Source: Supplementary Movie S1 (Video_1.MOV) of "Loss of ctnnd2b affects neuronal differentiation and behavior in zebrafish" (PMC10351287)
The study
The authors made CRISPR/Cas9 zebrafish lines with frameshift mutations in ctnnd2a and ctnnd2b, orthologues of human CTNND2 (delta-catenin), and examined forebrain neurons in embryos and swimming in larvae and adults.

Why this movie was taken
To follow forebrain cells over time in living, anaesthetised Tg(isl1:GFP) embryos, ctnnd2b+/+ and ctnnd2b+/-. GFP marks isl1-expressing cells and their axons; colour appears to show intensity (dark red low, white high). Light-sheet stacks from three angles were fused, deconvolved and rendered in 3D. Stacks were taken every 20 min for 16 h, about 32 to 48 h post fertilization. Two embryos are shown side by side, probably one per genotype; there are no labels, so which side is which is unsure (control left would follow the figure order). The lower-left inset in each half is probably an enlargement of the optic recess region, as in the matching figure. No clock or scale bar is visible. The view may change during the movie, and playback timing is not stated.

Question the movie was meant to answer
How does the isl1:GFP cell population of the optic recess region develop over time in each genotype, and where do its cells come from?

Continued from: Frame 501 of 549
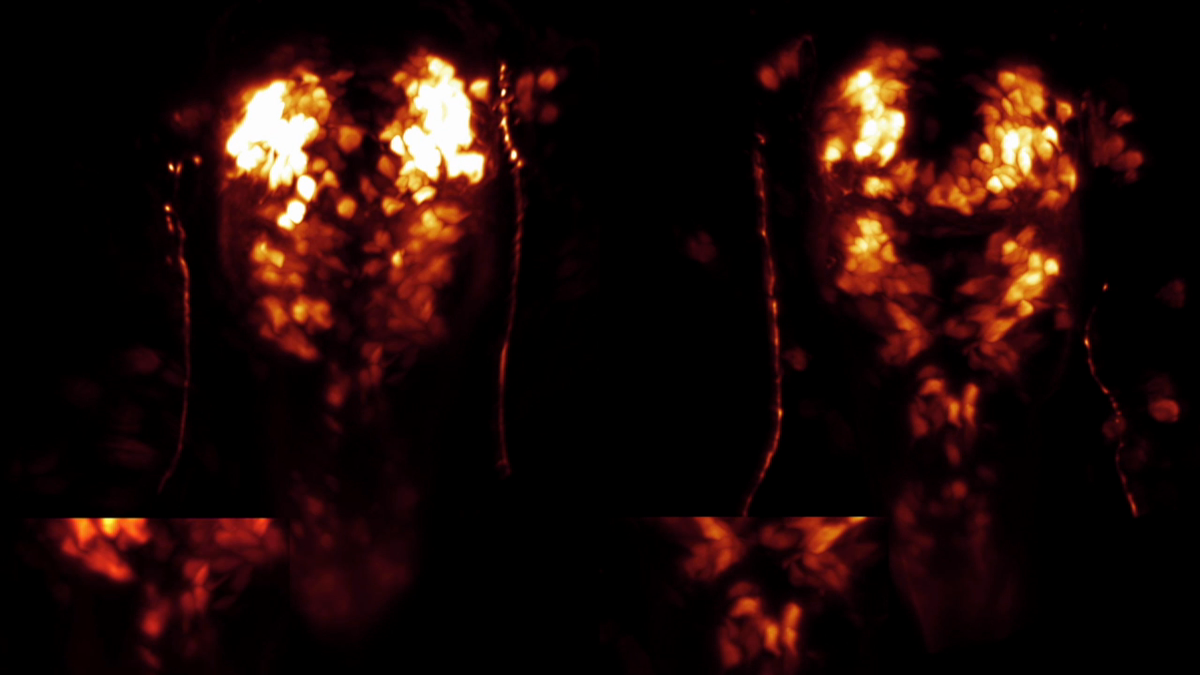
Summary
Isl1 marks young neurons, so GFP shows where the forebrain recruits them and where their axons run. At about 32 hours (frame 1), isl1 neurons formed paired, probably telencephalic clusters, with a thin commissure ventral to them and few cells between. Through frame 195, neurons were added mainly by cells brightening nearly in place, with occasional short migrations. One right-embryo neuron sent bright axonal signal along the existing commissure, which then stalled. By frames 195–261 a small optic recess group had formed. By frame 325 the clusters and ventral flanks were much fuller, and right-embryo optic recess neurons were changing shape. Beaded, presumably trigeminal axons lengthened outside the brain. From about frame 367 to 499 the heads made one full turn at a single time point, showing that these axons lie superficially and that some apparent bridges and gaps were overlap. Frame 500 brings one last stack, and frames 501–549 hold it unchanged.

The embryos do not advance together: the left changes stack about every 9.7 frames (39 stacks in all), the right about every 6.3 (60). Cell movement per stack is similar in both, which suggests the same interval. At 20 minutes each, that would be about 13 and 20 hours, neither matching the stated 16. Equal frames therefore need not be equal ages.

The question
The movie answers partly. In both embryos a few dim founders above the commissure become a discrete midline group (frames 129–325). The right group is larger and brighter even at matched stack number: about six to eight cell bodies near frame 236, against roughly two to four dim ones near frame 360 on the left, with several times the GFP. If the left embryo is the control, the heterozygote has more isl1 cells there; unlabelled sides, one embryo each, view-dependent counts and uncertain intervals leave this unproven.

Origin is not settled. Early cells brighten in place, favouring local isl1 activation, and no cell was tracked into the midline group. One right-embryo cell did leave a cluster's ventral edge, but settled laterally, ventral to the forming anterior commissure. The 48-hour optic recess region is bordered by the anterior and postoptic commissures (PMC5390081), so that cell and the ventral flanks probably lie within it too. Dim cells toward the flanks (377, 401) leave movement inside the region possible, but frame 501 shows that part of that route was overlap.

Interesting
First, a cell-poor band separates the telencephalic clusters from the ventral flanks, most clearly in the right embryo (325, 461, 501). Fine fibres seen there suggest that anterior commissure axons occupy it. I am fairly confident the band is real, less so of its contents. Acetylated-tubulin staining with a membrane label would test this.

Second, one side of the left embryo has a short chain of very bright neurons at its cluster's ventromedial edge, opposite dimmer cells. It keeps that side face-on from both directions (366, 445, 501). It could reflect earlier or stronger isl1 expression, or shallow depth. Confidence in a biological asymmetry is low; test with isl1 in situ hybridization and depth-corrected counts in many embryos of each genotype.

Third, the right optic recess group's GFP peaks near frames 204–229, then falls by about half by the end, while its body count and the embryo's overall signal stay similar. Meanwhile its long, bent cell becomes compact. The neurons may be turning isl1 down and remodelling as they settle, possibly through cadherin–delta-catenin adhesion. Confidence is low because depth, division and overlap remain possible; mosaic membrane and nuclear labels plus isl1 in situ hybridization, in both genotypes, would separate these.

